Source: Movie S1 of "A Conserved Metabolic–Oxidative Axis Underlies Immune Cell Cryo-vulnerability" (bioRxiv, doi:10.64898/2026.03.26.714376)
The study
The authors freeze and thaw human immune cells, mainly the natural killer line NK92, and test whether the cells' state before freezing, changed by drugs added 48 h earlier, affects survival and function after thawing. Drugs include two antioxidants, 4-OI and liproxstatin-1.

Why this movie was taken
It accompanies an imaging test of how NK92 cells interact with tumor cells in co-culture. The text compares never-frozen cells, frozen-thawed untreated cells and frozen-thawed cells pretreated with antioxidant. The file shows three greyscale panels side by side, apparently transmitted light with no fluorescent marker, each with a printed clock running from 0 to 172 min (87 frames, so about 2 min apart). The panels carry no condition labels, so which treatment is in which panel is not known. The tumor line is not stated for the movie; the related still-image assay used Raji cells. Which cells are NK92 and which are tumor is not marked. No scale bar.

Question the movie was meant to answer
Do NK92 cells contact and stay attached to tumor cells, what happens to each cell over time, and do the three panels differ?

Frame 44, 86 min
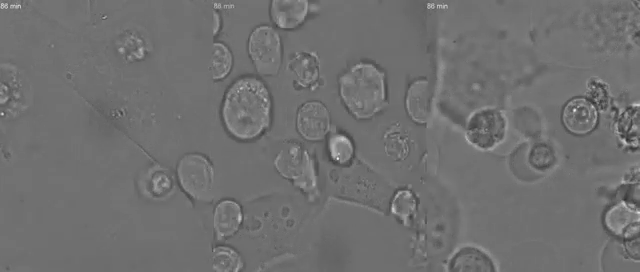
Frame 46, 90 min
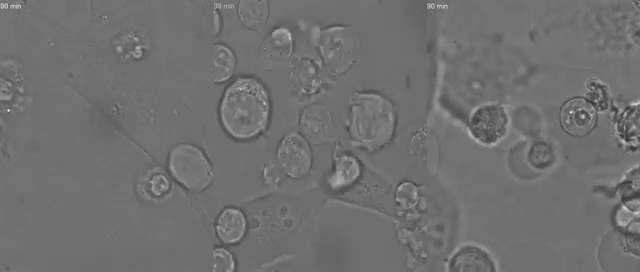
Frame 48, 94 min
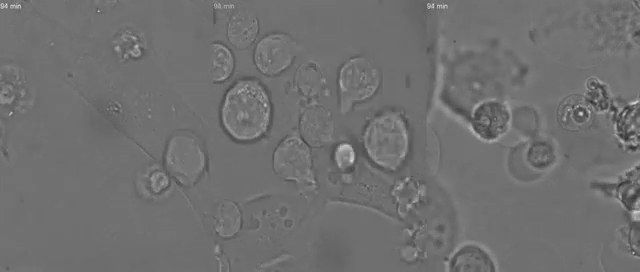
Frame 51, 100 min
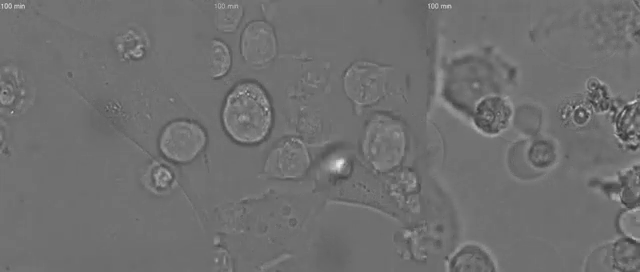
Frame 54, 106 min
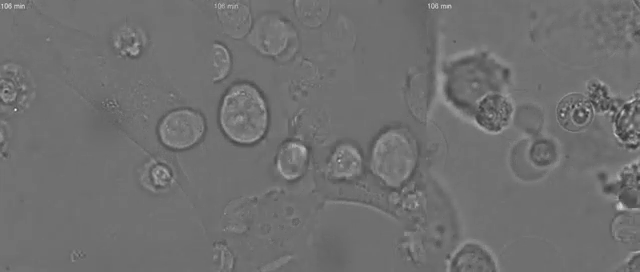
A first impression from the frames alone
A cell swings and reshapes around a fixed foot for over an hour without settling or leaving. The cell alternates between compact, bright, tall states and lobes thrown in different directions: upward and outward near frames 47-52, two-lobed at 58, sail-shaped at 64, upward at 74, lengthwise across the margin at 86, sideways at 87. Its base stays nearly fixed. Established view: a mature lytic synapse usually quiets crawling, while a crawling lymphocyte normally translocates. Protrusion and contraction both work here but do not move the body. This could be an attachment that cannot release (failed detachment), a motile cell tethered by its rear, or repeated failed synapse formation. Which of these holds bears on whether long contact is a useful measure of killing capacity.

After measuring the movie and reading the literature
Killer-like cell stays on target, constantly reshaping
One round cell, probably an NK92 killer cell, stays on a spread cell for about 130 minutes while throwing out lobes in all directions, but its base slides slowly instead of staying fixed, much like the long, restless contacts already described for activated natural killer cells.

A lymphocyte-like cell in the middle panel settles on the edge of a thin spread cell at about 40-42 min and is still on it when the film ends at 172 min. The first reader's window begins partway through: the contact lasts about 130 min. This is one measured cell. Throughout, it alternates between compact, tall, bright shapes and lobes thrown in all directions. After removing displacement, successive outlines overlap 0.68, against 0.93 and 0.97 for two large round cells; a poorly outlined small neighbour gives 0.75, so the contrast with a cell of its own size is weak. Lobe directions are even and the bright states have no clear period.

The "fixed foot" did not hold up. No pixel stays covered through frames 44-87, and the mean position slides about 24 px across the end of the target while the target's edge hardly moves. Nor is the cell unusually confined: an apparent difference from a random walk (p=0.006) vanishes when every third frame or fewer is used (p 0.37-0.71), and the motion is fast wobble on slow drift. The small cell beside it is as confined. Short-lived tails that hold the recoiling body do occur, at frames 34-37 and about 46-47. The picture is a contact patch that shifts over tens of minutes. Cells taking turns is unlikely but not excluded.

The target's outline is still present at the end, while the adjoining spread cell collapses into blebs near 140-142 min. Viability was not measured, and which cells are NK92 and which tumour is inferred from shape.

The best reading is the known attachment mode. IL-2-activated NK cells remain attached for a mean of 110 min while visibly trying to leave; NK92-MI on adherent U-2 OS often keep contact for over an hour; and the NK92 here were grown in IL-2. The stricter published definition of motile scanning cannot be claimed: on an assumed scale, the path passes at 2 min sampling but not at 6 min. Failed release is not needed, and failed synapses cannot be tested without calcium, granule or death reporters.

The source paper uses the movie only to support an adhesion claim. Figure 3G shows stills of round Raji conjugates, and neither the text passages found nor Figures 3, S3 and S4 report dwell time, reshaping or target fate. Panels are unlabelled and there is no second movie, so no link to freezing or antioxidant can be drawn. One left neighbour on the same target looks similar by eye. What remains is a modest example: in this one case a long contact was not followed by visible target collapse within the film.

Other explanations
1. Failed detachment, a tether that cannot release (about 12%). For: tails at frames 34-37 and about 46-47 with the body recoiling. Against: footprint slides about 24 px and no pixel is held through 44-87.
2. Repeated failed synapse formation (about 5%; could coexist with the main reading). For: repeated compact bright bouts, target outline persists. Against: bouts equally fit height and focus change; no reporter. Untestable here.
3. Different cells taking turns (about 5%). For: frame pairs 34-35 and 46-47 have low outline IoU (0.13-0.23), and other cells pass close. Against: body or tail can be followed by eye through both; paired bright granules recur from about frame 22 to 66, though not clearly later.
4. Drift, compression or display artefact (under 3%). Against: target edge is steady and two large round cells keep aligned IoU of 0.93-0.97.
5. Identities reversed, or a dying blebbing cell (about 5%, overlaps others). Against: it re-rounds and re-extends for 130 min without fragmenting; identity itself is unmarked.

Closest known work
Nearest: PMC3945532 (Olofsson 2014; opened). Same: activated NK cells stay attached for a mean of 110 min while seeking to migrate away; some scan the target surface. Differs: primary NK cells, 293T targets, known identities. Left as new: only this example, an unmarked NK92-like cell on a flat spread cell with a slowly sliding footprint.
PMC5216932 (Oncotarget 2016; opened): NK92-MI on an adherent target often keep contact for over 1 h, and kill efficiently; long contact on a surviving target is not dissected in the passages read.
PMC13265450 (opened): NK-92 and CAR-NK-92 on adherent SKOV3, attachment and killing times; no shape dynamics in the passages read.
PMC7568558 (opened): cryopreservation cuts NK motility in 3D; context only.
PMC3464457 (opened): keyword passages not informative.
PMC8410835 (abstract only): CTL often fail to kill solid-tumour cells in 1:1 conjugation.

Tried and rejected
- Fixed foot: rejected as stated (0 px common to frames 44-87).
- More confined than chance: my first result (p=0.006) did not survive coarser sampling (p 0.37-0.71), so it is dropped.
- Motile-scanning criteria: path limit met at 2 min but not 6 min sampling, so not claimed.
- Regular oscillation: none. Preferred swing direction: none (resultant 0.05).
- Automatic outlines of the left neighbour, a panel 1 cell and a panel 3 cell failed or drifted; not used.
- Searches on failed detachment or caspase-dependent release: no direct match in title or abstract.
- Comparison by treatment: impossible without labels.

